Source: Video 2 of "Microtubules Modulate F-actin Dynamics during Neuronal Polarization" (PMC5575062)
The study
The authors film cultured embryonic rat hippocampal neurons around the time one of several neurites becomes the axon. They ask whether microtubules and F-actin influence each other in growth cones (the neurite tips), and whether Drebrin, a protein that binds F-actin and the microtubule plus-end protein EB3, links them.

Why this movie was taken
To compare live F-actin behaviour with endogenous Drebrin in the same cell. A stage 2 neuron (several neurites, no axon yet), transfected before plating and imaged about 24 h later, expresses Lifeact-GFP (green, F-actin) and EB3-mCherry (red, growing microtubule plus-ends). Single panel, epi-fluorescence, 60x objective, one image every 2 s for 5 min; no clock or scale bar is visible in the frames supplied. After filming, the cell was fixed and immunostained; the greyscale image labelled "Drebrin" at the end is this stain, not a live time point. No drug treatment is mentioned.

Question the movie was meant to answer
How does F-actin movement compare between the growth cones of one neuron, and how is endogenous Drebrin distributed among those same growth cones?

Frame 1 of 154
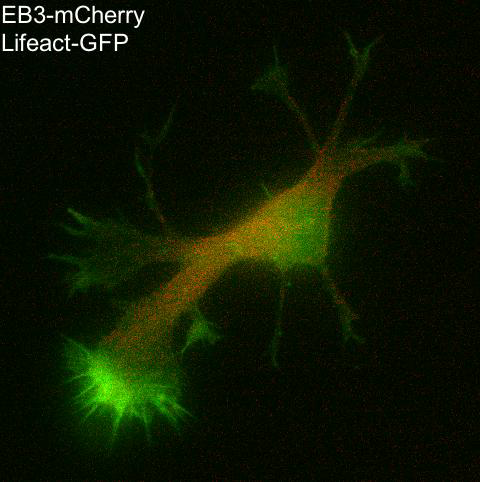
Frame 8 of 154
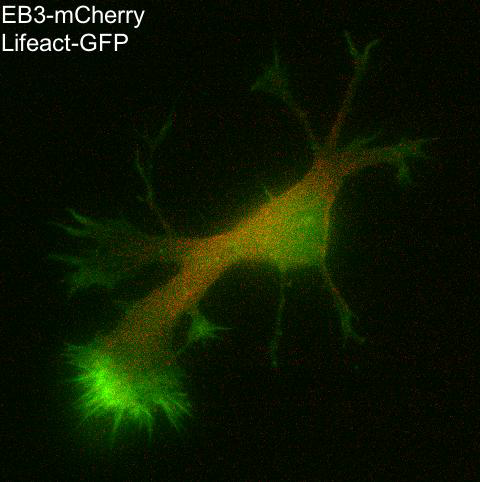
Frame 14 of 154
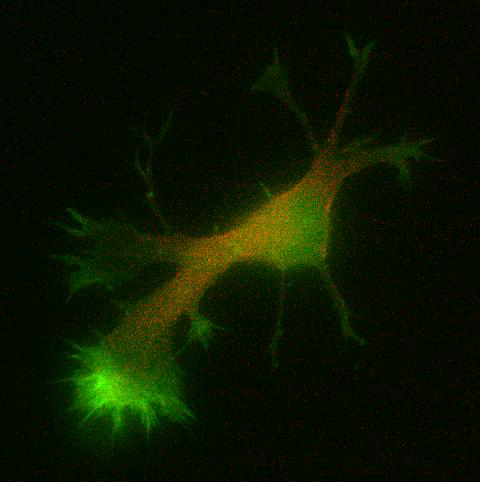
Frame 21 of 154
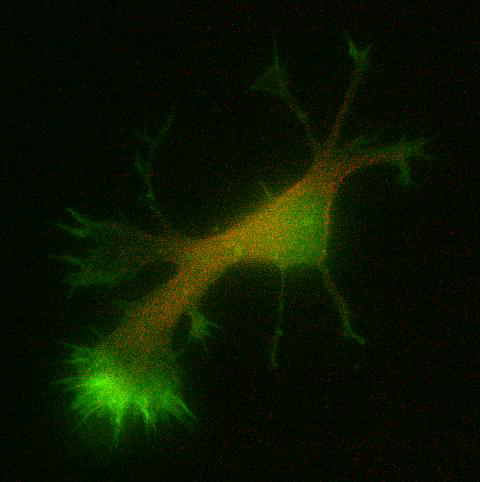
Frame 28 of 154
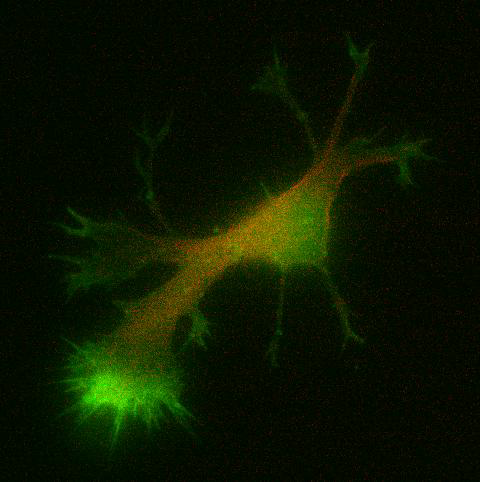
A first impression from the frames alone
Drebrin and live F-actin are uncoupled in the side cone. Seen: the side cone's Lifeact signal is far weaker than the large cone's and falls by about 40% in the first 100 s (note 7). Yet its Drebrin stain approaches the large cone's brightness, and its fixed body is broader than when last filmed. Inference: Drebrin may remain on a stable filament pool that Lifeact reports poorly, may crowd Lifeact off filaments, or may have been recruited as the cone recovered before fixation. The first two would make the Drebrin-to-Lifeact ratio a readout of filament state and not of actin amount. This cone also has the faintest inward flow, which would fit a stabilised network, but the measurement is weak.

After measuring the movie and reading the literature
Side growth cone's Drebrin excess depends on timing
In one neuron, a small growth cone seems to have too much Drebrin for its live actin label mainly because it was compared with the one unusual, very bright cone; against seven other small cones its ratio goes from ordinary or lowest to modestly highest, depending on which minute of live film is compared with the later stain.

The test that would settle this cannot be run: Drebrin was not filmed live in this neuron, and there is no phalloidin, inert volume marker or stated fixation delay. Everything about endogenous Drebrin rests on one cell, nine cones and one stain.

The raw events are real. The side cone lost 40% of its Lifeact in about 100 s and did not recover on film; its neighbouring shaft was steady. Its fixed Drebrin nearly equals the large cone's (mean 109 vs 100; p90 177 vs 194).

The comparison misleads. The large cone has the lowest Drebrin/Lifeact ratio in nine of nine combinations of statistic and live window, 0.31-0.49 times the small-cone median. Against the seven other small cones, the side cone ranks 2nd, 8th and 8th of eight by mean, p90 and integral with the first frames, but 1st by all three with the last frames (1.45, 1.21 and 1.35 times the median). That late mean excess speaks for the first reader and I keep it as seen; it is clear by mean only. It arises as one later stain is divided by a falling live signal.

Why the large cone is low is inferred. Filtering out broad light moves its last-frame ratio inside the small-cone range, but not its first-frame ratio, so thickness is only a partial, untested answer. A genuine difference in its actin or Drebrin loading remains possible.

Whether the side cone regrew before fixation is also open. It looks broader by eye, but its stained area is smaller than its last Lifeact area, in proportion to other cones, and its outline matches the last frames better than the first. Stain pattern slightly favours early frames.

The live pairs give little leverage. Of 18 tips in three cells, only one lost at least 30% of its Lifeact, and Drebrin fell equally (0.65 vs 0.63). Of six tips losing about 10% or more, Drebrin fell at least as much in three and less in three; Video 3's axonal cone kept 0.99 of its Drebrin at 0.87 Lifeact. Drebrin was overexpressed, and shape change or bleed-through could mimic coupling. Lifeact losses of 30% or more occurred in 2 of 12 protrusions in Video 5.

The paper shows this cell in Fig. 2a,b but leaves this cone unnumbered, and plots Drebrin against flow only. Its supplement shows Drebrin matching phalloidin in one fixed cone and a small Drebrin-bright cone near a soma.

I judge the reported mismatch mainly a reference and timing artefact, about 70%. Drebrin retention is possible, about 10%; crowding less so. No cause was shown, and flow in the side cone could not be measured.

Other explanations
Exclusive shares; the best reading holds about 70%.
1. Drebrin kept on a stable pool after Lifeact loss, about 11%. For: late mean ratio highest of 8 small cones; in the Video 3 axonal cone Lifeact fell to 0.87 while Drebrin stayed 0.99. Against: late excess only 1.21-1.45x; the single large live loss (1 of 18 tips) was coupled, 0.65 vs 0.63.
2. Drebrin crowds Lifeact off filaments, about 4%. For: Lifeact overlaps cofilin and myosin sites; drebrin models clash with those proteins; overlap with Lifeact is only inferred. Against: the Drebrin-bright large cone has the brightest Lifeact.
3. True difference in filament type or Drebrin loading in the large cone, about 15%. For: low ratio in 9 of 9 measures, first-frame top-hat does not remove it. Against: the Drebrin-YFP-brightest or dominant cone had the highest ratio in Video 3 (1.48 vs 0.58-1.18) and Video 10 wild type (0.88 vs 0.58-0.73), and one of two large cones did in S142D (1.25); overexpressed protein.
Within the best reading: regrowth before fixation is possible but has no area support; plain time mismatch and measurement scatter suffice.

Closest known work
Nearest: PMC5575062 (opened): same cell and stain; Drebrin vs flow and, in one fixed cone, Drebrin vs phalloidin. Left as new: only the per-cone Drebrin/Lifeact ratio and its dependence on live window, one cell.
PMC7717565 (opened, passages): Lifeact competes with cofilin and myosin; drebrin not in the passages returned.
PMC13443164 (opened, passages): drebrin sterically displaces other actin binders; Lifeact not in the passages returned.
PMC5690639 (opened, passages): actin probes label some networks incompletely and alter neuron shape; no drebrin comparison seen.
PMC4805541 (opened, passages): actin waves reactivate neurite tips, whose cones later shrink; slower sampling.
PMC12457675 (opened, passages): transient actin rises with alternating cone retraction and extension within 10 min.
PMC3899004 (not opened, search summary only): drebrin-A-bound stable F-actin leaves mature spines.

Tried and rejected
Bleaching, drift and repeats and glow do not explain the Lifeact fall. Saturation is minor. Neighbour-cell stain is unlikely from outline continuity. Regrowth measured by area: not supported. My earlier wording that the two live movies never showed Drebrin holding up is withdrawn: Video 3's axonal cone did, mildly. My earlier wording that tips bl and bm both showed coupled loss is narrowed to bm; bl's high correlation reflects a rise. Automatic segmentation failed; hand boxes used. Flow in the side cone unmeasurable. Video 4 not measured; S142A cell not measured.

